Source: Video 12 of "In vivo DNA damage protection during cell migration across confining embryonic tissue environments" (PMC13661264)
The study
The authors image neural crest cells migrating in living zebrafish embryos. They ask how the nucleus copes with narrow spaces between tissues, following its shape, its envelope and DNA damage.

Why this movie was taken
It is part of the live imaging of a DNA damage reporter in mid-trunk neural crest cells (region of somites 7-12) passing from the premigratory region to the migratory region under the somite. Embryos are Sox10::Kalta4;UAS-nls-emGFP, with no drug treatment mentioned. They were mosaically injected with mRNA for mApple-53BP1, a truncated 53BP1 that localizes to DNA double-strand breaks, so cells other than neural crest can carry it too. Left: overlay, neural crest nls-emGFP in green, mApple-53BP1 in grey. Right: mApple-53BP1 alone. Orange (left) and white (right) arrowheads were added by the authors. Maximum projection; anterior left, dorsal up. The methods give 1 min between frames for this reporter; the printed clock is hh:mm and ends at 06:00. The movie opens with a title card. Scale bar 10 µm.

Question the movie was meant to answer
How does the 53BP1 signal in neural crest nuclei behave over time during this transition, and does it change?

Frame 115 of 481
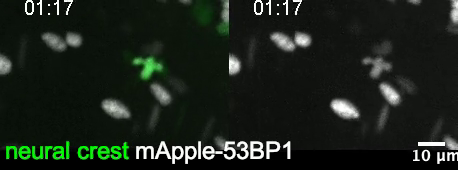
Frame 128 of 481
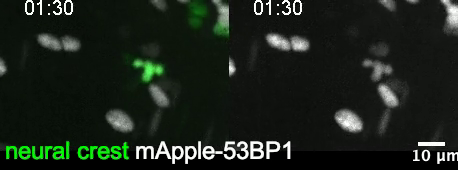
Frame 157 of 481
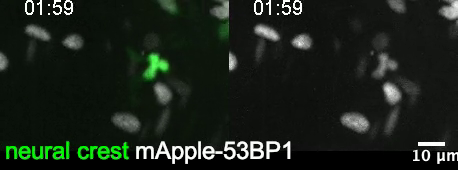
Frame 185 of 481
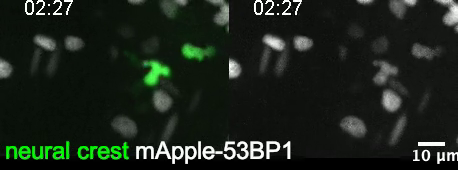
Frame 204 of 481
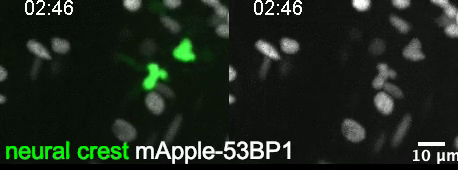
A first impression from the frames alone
Two crest cells in succession take the same three-way shape at the same tissue site, as if each casts a fixed branch point between tissues. Seen: the first nucleus holds anterior-dorsal, posterior and ventral lobes for over an hour, meeting a short distance dorsal to the round GFP-negative nucleus. After it leaves, the second nucleus comes to about the same position relative to that neighbour. At 04:55 it shows an anterior-dorsal process, a posterior stub and a ventral leading process, in nearly the same three directions. Inference: the branched nucleus may be a mould of a fixed junction of extracellular gaps rather than a shape set by the cell. The two cells leave by different exits, the first anteriorly and the second ventrally, so this would be a real decision point. The earlier notes describe each cell separately and do not link their sites. The projection hides depth, and the landmark nucleus could itself move.

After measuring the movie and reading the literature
Two successive crest cells branch at nearby sites
In one zebrafish movie, two neural crest cells passing one after the other spread in nearly the same three directions about 4 to 9 micrometres apart, but only the first cell's nucleus was three-lobed, so a fixed branch point in the tissue is possible and not shown.

What could not be tested comes first. Video 12 has no tissue label and no depth, so whether a three-way gap exists at this site, and whether it shapes the nucleus, is unknown. One prediction of the idea that each nucleus is a cast also failed: the second nucleus is not three-lobed.

The first cell is clear. Its nucleus, in the mApple channel and so free of the saturated GFP, has three arms in 133 of 154 frames, against 1 of 21 before, and leaves intact anteriorly. The second nucleus has three arms in 1 of 92 frames; it bends, pinches and becomes a rod. What is shared is the outline of the cell. Its arms point +144, -1 and -117 degrees, against +151, -13 and -132 for the first cell's outline. So direction repeats in 2 of 2 cells; nuclear shape in 1 of 2.

Site is near, not the same. Five GFP-negative landmarks place the second junction 4.2-8.6 um from the first, anterodorsal, with a leave-one-out mean of 5.2-6.5 um. The round landmark drifts by several micrometres and misleads alone. The second cell also matches the three directions in 20 of 60 frames at an earlier position, though in 85 of 85 frames near the shared site. Body-axis polarity is therefore a serious rival.

Other movies give mixed support. In Video 3, in another embryo, a horizontal dextran line is present before crest cells arrive. In 2 of 2 segments the leading nucleus becomes more irregular there, and cells, later ones included, stop at it; but it turns along the line in only 1 of 2, and later nuclei are not three-lobed. Video 7 has one T-shaped nucleus. None of 5 movies shows two successive nuclei with the same three-way shape. That the Video 12 site is this line is inference.

A T-shaped crest path is known: PMC9129880 models it with horizontal freedom at the neural tube/notochord boundary. Different exits by paired cells at forks are known in neutrophils (PMC7220926). The source text covers confinement and repeated deformation, and the supplement pages opened show only measurement examples; its main figures were not available.

What remains new is narrow: one long-lived three-lobed nucleus, followed by one cell with similarly directed processes 4-9 um away. The cause is untested. Extracellular-space labelling with single z-planes over several successive cells would decide it.

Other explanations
1. Body-axis polarity without a fixed junction: anterior and posterior processes plus the ventral migration axis. For: cell 2 shows matching arms in 20 of 60 frames at an earlier site; the two sites differ by 4.2-8.6 um; two of three arms are near the embryo axes. Against: consistent (85 of 85 frames) only near cell 1's site. Probability 0.35.

2. The follower tracks the leader by trail or contact. For: followers accurately follow the leader's track in trunk chains (PMC4893160). Against: different directions of exit, 1 of 1 pair. Not testable here. Probability 0.1.

3. Projection or display artefact. Against: cell 1's lobes are in mApple in 133 of 154 frames. For: cell 2's arms rest only on displayed, saturated GFP, and overlap in depth is invisible. Probability 0.05.

4. Nuclear breakdown or division of cell 1. Against: it leaves as one intact nucleus after more than two hours. Probability below 0.03.

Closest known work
PMC9129880 (passages opened), nearest: the zebrafish trunk crest path is modelled as a 'T' with a space of horizontal mobility where notochord and neural tube meet, because cells regularly move in; under Notch inhibition cells accumulate there and some turn anteriorly or posteriorly. Same: a fixed site with horizontal and ventral options. What is left as new: one nucleus holding three lobes for over two hours, and two successive cell outlines with similar arms nearby, in one embryo.

PMC4893160 (passages opened): followers follow the leader's track on the medial path; no nuclear shape.

PMC7220926 (passages opened): paired neutrophils take different branches at capillary forks (23 of 32); different cells, no nuclear mould.

PMC12307229, PMC6627020 (not opened, search abstracts): nucleus as a pore probe, and nuclear deformation in 3D pores.

PMC13661264 (source, passages): confinement deforms the nucleus.

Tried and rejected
Landmark tracking by local centroid collapsed onto wrong nuclei and was replaced. A first skeleton script gave no output, rewritten. The flat nucleus is unreliable before about frame 204 and the faint nucleus was found in only 36 frames; neither is used alone, yet both enter the five-landmark mean. The five landmarks share one frame motion, so their SEM is not an independent error. I first wrote that leading nuclei in both Video 3 segments turn along the line; the median test showed this in 1 of 2, and the claim is withdrawn for the left segment. Line position in Video 3 is a fixed y of 140 px, approximate. No chance probability for the angle match: two cells, biased axes, reference chosen from the data. The Video 3 later cells were judged by eye.

